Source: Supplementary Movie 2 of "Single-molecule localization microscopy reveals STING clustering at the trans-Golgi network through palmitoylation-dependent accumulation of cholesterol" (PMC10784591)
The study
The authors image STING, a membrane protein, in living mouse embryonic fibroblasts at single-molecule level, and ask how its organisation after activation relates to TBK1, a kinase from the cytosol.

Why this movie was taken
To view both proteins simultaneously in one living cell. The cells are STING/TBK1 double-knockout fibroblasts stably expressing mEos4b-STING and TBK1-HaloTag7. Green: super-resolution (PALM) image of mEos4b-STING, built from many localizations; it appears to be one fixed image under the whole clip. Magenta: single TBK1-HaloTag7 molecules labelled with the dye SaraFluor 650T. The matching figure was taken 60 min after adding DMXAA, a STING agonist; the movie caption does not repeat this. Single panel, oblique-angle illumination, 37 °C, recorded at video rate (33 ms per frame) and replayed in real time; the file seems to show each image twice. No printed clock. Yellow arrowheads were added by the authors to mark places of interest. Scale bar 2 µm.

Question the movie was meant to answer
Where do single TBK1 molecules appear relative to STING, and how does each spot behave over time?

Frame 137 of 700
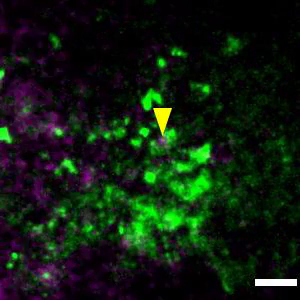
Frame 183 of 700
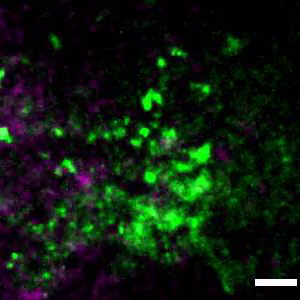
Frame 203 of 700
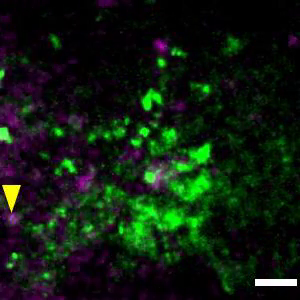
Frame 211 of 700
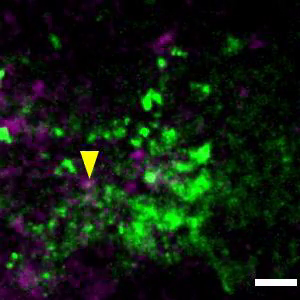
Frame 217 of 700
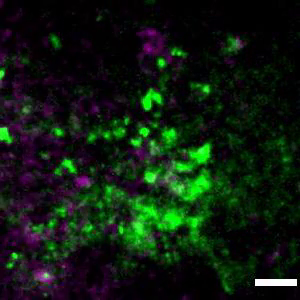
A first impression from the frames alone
The longest-held TBK1 sits almost off mapped STING, creeps slowly and becomes dimmer late in its stay. Seen: TBK1 is present here in nearly every image for about 3.6 s, longer than at any dense STING patch. Comparing sampled frames, the spot is not strictly fixed. It seems to creep by roughly 0.3 µm toward the weaker STING field below it between frame 137 and frames 320-340, with little sideways shift. It repeatedly broadens and tightens (broad at 220, compact at 217 and 240). It looks brighter up to about frame 260 than at 280-340. Known: TBK1 is a dimer, so one complex can carry two HaloTags. Inference: this could be one TBK1 dimer on a slowly moving vesicle or small STING assembly that moves slightly in depth, with one of two dyes lost partway. It could also be serial capture of several TBK1 molecules by one anchor.

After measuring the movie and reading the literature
One long TBK1 stay, marked as seven contacts
One spot of the kinase TBK1 stayed for 3.6 seconds while creeping about 0.4 micrometre from STING-poor ground onto denser STING, with no sign of losing one of two dyes, and the authors' arrowheads mark this single stay as seven separate contacts, for a reason the movie does not settle.

What could not be shown comes first. The raw data, the authors' STING boundary, STING positions from the same seconds and a STING-null movie are unavailable, and the one test I could run of why the authors' arrowheads come and go did not support my first idea.

The stay itself is solid. Beside the main STING mass a TBK1 spot appears within two images, is found in 107 of 108 consecutive images (3.6 s) and vanishes within two. It is the longest track in the clip; the next lasts 43 images. The dye bleaches with a 7.3 s lifetime, so the length is not strange in itself.

The creep is solid too: 0.41 µm downward, where a fixed spot with this noise would give at most 0.08 µm. It survives in images without arrowheads, and arrowhead masking adds 0.02 px of bias. Other spots move differently, so the field is not drifting as a whole. Slow diffusion explains the path as well as transport does (p=0.27). The spot moves from STING-poor ground to moderately dense STING, so 'almost off STING' is true only early.

The two-dye reading fails. Integrated brightness is flat, and a test that finds an imposed halving in 200 of 200 trials finds none. Broadening has no memory between images. Replacement by successive molecules is not excluded.

The authors' arrowheads mark this one stay seven times, 30 of 108 images, mean 141 ms, and TBK1 persists after six of the seven endings. Elsewhere signal continues after 8 of 16 endings. Since residency is defined as time inside a STING boundary, I first read the gaps as noisy boundary crossings. Simulation allows this with my 72 nm noise, but gives longer runs with less. Image by image, arrowheads follow the slow creep onto STING (AUC 0.83), yet with that trend removed they hardly follow the map (AUC 0.55-0.57, p=0.12-0.17), and 18 of 40 late unarrowed images also lie above a gate of 40. Hand placement is as good an account, and the closeness of 141 to the published 149 ms may be chance.

L373A and MRT67307 shorten the published lifetime while cluster size stays the same, so binding does matter to that number.

Fig. 8a marks this spot without its duration. What is left as new is one 3.6 s, creeping stay carrying seven marks: a small, testable case of a known scoring problem (ExTrack).

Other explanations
1. Two-dye TBK1 dimer losing one dye midway (3%): no halving, test finds imposed halving in 200 of 200. A dimer with one visible dye remains possible.

2. Serial capture of several TBK1 molecules by one anchor (about 20%): for, weak images at frames 145 and 205; against, one image of 108 below threshold, steady brightness, labelled TBK1 under 1-2 nM by the authors' estimate. Compression could hide short gaps.

3. Anchor without STING, such as an endosome (about 25%, overlaps with the best explanation): for, early position at map median, and another 43-image track at map value 15; TBK1 puncta on endosomes are published. Against: path ends on denser STING, one path only.

4. Stage drift, camera offset or arrowhead contamination (3%): other spots disagree in direction, creep holds without arrowheads, mask bias 0.02 px.

5. Directed transport versus slow diffusion: not separable (p=0.27).

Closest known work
Nearest: PMC10784591 (source, opened): same spot marked, 150 ms mean. Left as new: the 3.6 s length, 0.4 µm creep and seven marks on one stay.
PMC9997658 ExTrack (opened, passages): localization noise makes states hard to assign from single steps. Same general problem; motion states, not a cluster boundary, and no TBK1.
PMC10526803 (opened, passages): single mRNAs stay at condensate edges for at least 20 s. Edge residence is similar; different molecule, no split dwell.
PMC11914254 (opened, passages): TBK1 puncta on and along endosomal structures; fits a moving-carrier anchor; ensemble EGFP-TBK1 in COS7.
PMC10511044 (opened, passages): TBK1 puncta at the TGN after DMXAA; 30-s intervals, no dwell times.
PMC10907724 (search result only): OPTN as a TBK1 platform in mitophagy.

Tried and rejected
Two-dye step: rejected. Width cycle: rejected. Field drift: unlikely. Arrowhead contamination of position: rejected. Directed motion: not separable. Arrowheads as image-by-image boundary crossings: tested after the first draft and not supported once the slow trend is removed. Shorter lifetimes as purely an effect of smaller clusters: argued against by L373A and MRT67307, where cluster size is unchanged but lifetime falls. All arrowheads as cut-up longer stays: rejected, 8 of 16 elsewhere end without continued signal. The first fit clipped early y at a bound and was redone.

